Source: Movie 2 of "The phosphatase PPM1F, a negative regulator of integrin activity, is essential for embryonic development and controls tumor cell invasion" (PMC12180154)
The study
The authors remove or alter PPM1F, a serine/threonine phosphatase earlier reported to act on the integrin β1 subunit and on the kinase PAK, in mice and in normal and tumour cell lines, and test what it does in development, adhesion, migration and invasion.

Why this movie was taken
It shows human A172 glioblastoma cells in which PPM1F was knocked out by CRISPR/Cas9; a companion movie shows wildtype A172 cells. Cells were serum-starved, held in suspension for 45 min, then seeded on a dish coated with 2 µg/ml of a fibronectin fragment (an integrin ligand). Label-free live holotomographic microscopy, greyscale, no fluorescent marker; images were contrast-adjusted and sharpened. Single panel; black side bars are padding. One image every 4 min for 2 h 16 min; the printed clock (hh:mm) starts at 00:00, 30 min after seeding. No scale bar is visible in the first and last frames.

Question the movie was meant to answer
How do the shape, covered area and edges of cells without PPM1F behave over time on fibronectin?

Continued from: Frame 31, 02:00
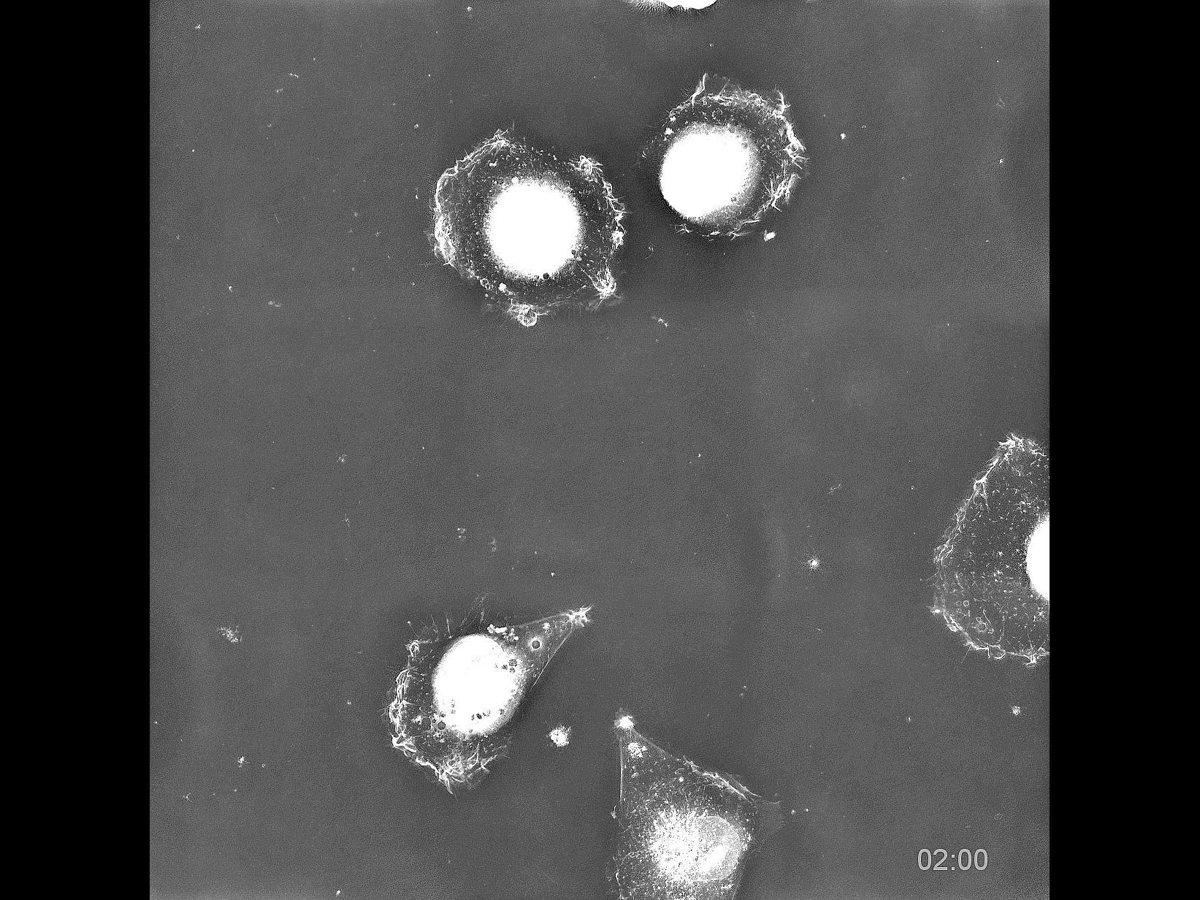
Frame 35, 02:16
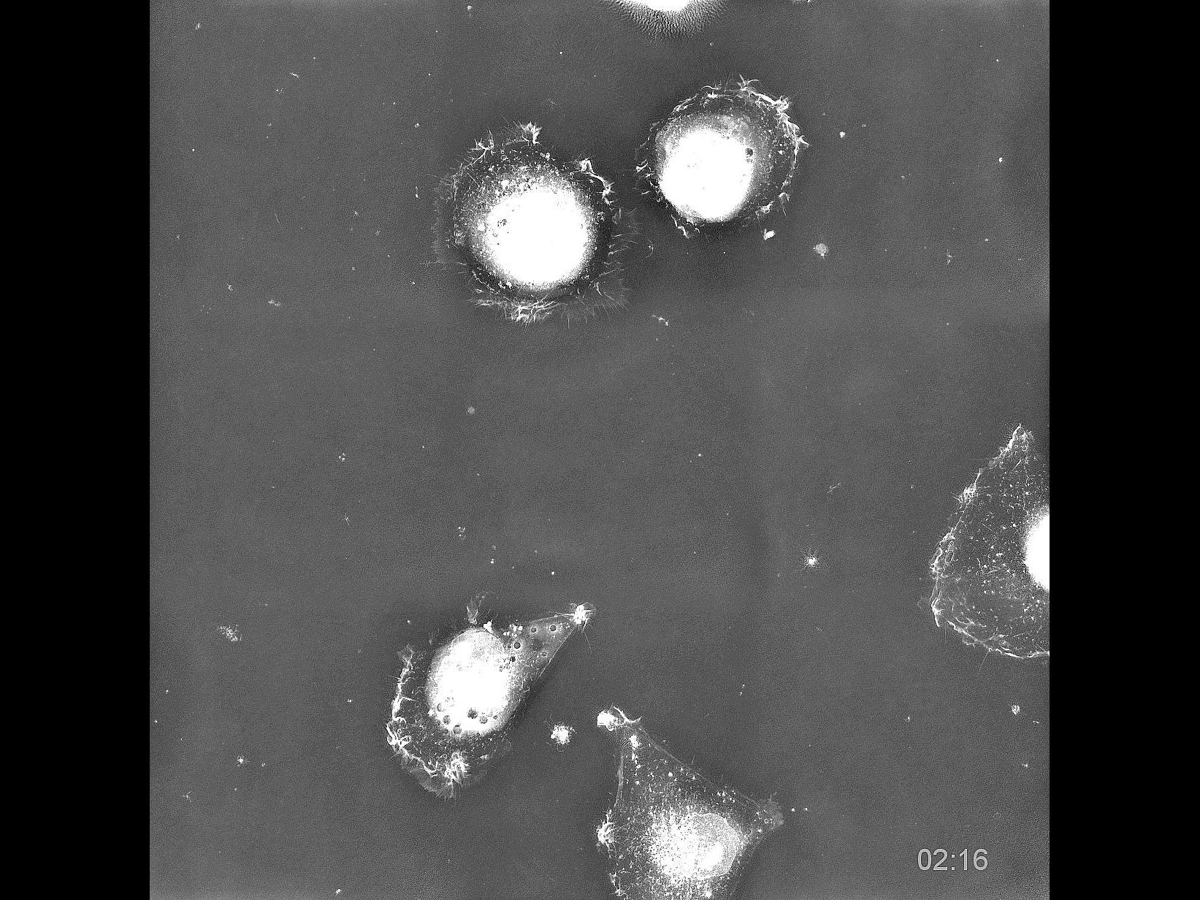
The cells end the recording, 2 h 46 min after seeding, still renewing their edges rather than settling. The central cell pulls in about a tenth of its footprint between 02:04 and 02:12, leaving opposing ruffled tufts, then shows faint, finely spiked sheets along both flanks by 02:16. These are probably fresh lamellae with filopodia, though some spikes could be retraction fibres. Its thick body also looks broader, perhaps starting to flatten; its neighbours' bodies do not broaden in that frame, which argues against a general focus change, but one frame is not proof.

The formerly blebbing cell regains ruffles facing the central cell from 02:04, yet the lamella there stays about half the area of the far side, so its asymmetry persists. Vacuoles enlarge beside its thinning body, possibly macropinosomes from ruffle closure.

In the flattened cell, the thin corner sheet becomes a ruffled tuft by 02:08, a new side tuft forms, and even the upper corner shifts outward. The side cell sharpens one corner between tense edges. The vacuolated cell shows more vacuoles, partly perhaps because its body is thinning, and keeps its tapered process and crescent without moving. In the wildtype movie at this time, cells are broad and flat with nuclei showing, so these thick bodies are a clear difference between the two recordings.

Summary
Glioblastoma cells spread when integrins bind fibronectin, probably letting Rac–Arp2/3-driven actin push out lamellae that new adhesions hold against actomyosin tension. PPM1F restrains PAK (PMC7547661); whether it also acts through β1-tail phosphorylation in A172 cells is disputed (PMC8761493). None of these molecules is visible here.

At 00:00, 30 min after seeding, most cells are thick bodies with patchy, ruffled skirts, one only blebs, and a cell cut off by the upper frame edge shows lobes and never a visible lamella. By 00:28 the cell at the lower frame edge has flattened, exposing its nucleus, while the central cell has merged its scattered protrusions into a broader rim. The blebbing cell switches to spreading between 00:32 and 00:36. The central cell gains about 60% in footprint by 01:04 and little afterwards, whereas the late spreader adds roughly half again after 01:04. Ruffles, notches and corners continue to turn over. By 01:44 the flattened and side cells have taut edges between ruffled corners, and the vacuolated cell has a crescent opposite a tapered process. At 02:16 edges are still remodelling, without sustained migration.

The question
The movie and its wildtype companion answer it descriptively. PPM1F-knockout cells attach and spread, but slowly and unevenly: one flattens by 00:28, while the central cell stays thick-bodied to the end. Covered area rises mostly early (00:00 to 01:04), then protrusion and retraction nearly balance in the central cell. Shapes range from rounded to angular to tapered, and edges stay ruffled and restless. Wildtype cells at 00:00 already have continuous, rounded lamellae, and two isolated ones cover about 25,000 pixels against 17,000 for the central knockout cell, whose footprint never much exceeds 28,000; this assumes equal scales. Nearly all wildtype bodies have thinned by 00:44, but the central, vacuolated and late-spreading knockout cells still have thick bodies at 02:16. The authors' caption says wildtype cells spread fast and start to migrate. Wildtype edges ruffle too, so the difference is delayed, less productive spreading rather than ruffling itself. This is one movie per genotype, wildtype cells are denser, several knockout cells are cropped, and there is no rescue, so cause is not shown here.

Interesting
1. The blebbing cell begins adhesive spreading within about 4 min (00:32 to 00:36), about an hour after seeding, while the cell at the upper edge keeps its lobes throughout. This could be a threshold switch from Rho-driven contraction to Rac-driven protrusion, reached later without PPM1F. The switch is clear, its mechanism a guess. Rho and Rac biosensors, ROCK inhibition and graded fibronectin coating in both genotypes would test it.

2. Low-index vacuoles change in number and position in the vacuolated cell, sit in its tapered process from about 01:28, and appear in the late spreader from about 01:56. Wildtype cells have them too, so they are not specific to the knockout. They may be macropinosomes formed by ruffle closure; confidence is low. Fluorescent dextran uptake with and without EIPA would test this.

3. Relative to debris on the dish, the vacuolated cell's body creeps about 0.4 body diameters toward its lower lamella by 01:24, then stops, just before it shows a lasting ruffled crescent opposite a tapered process (01:44 to 02:16). Strong adhesion at both ends might stall it. The displacement and shape are clear, the cause uncertain. Longer imaging, paxillin labelling and traction-force measurements in knockout, wildtype and rescued cells would test it.

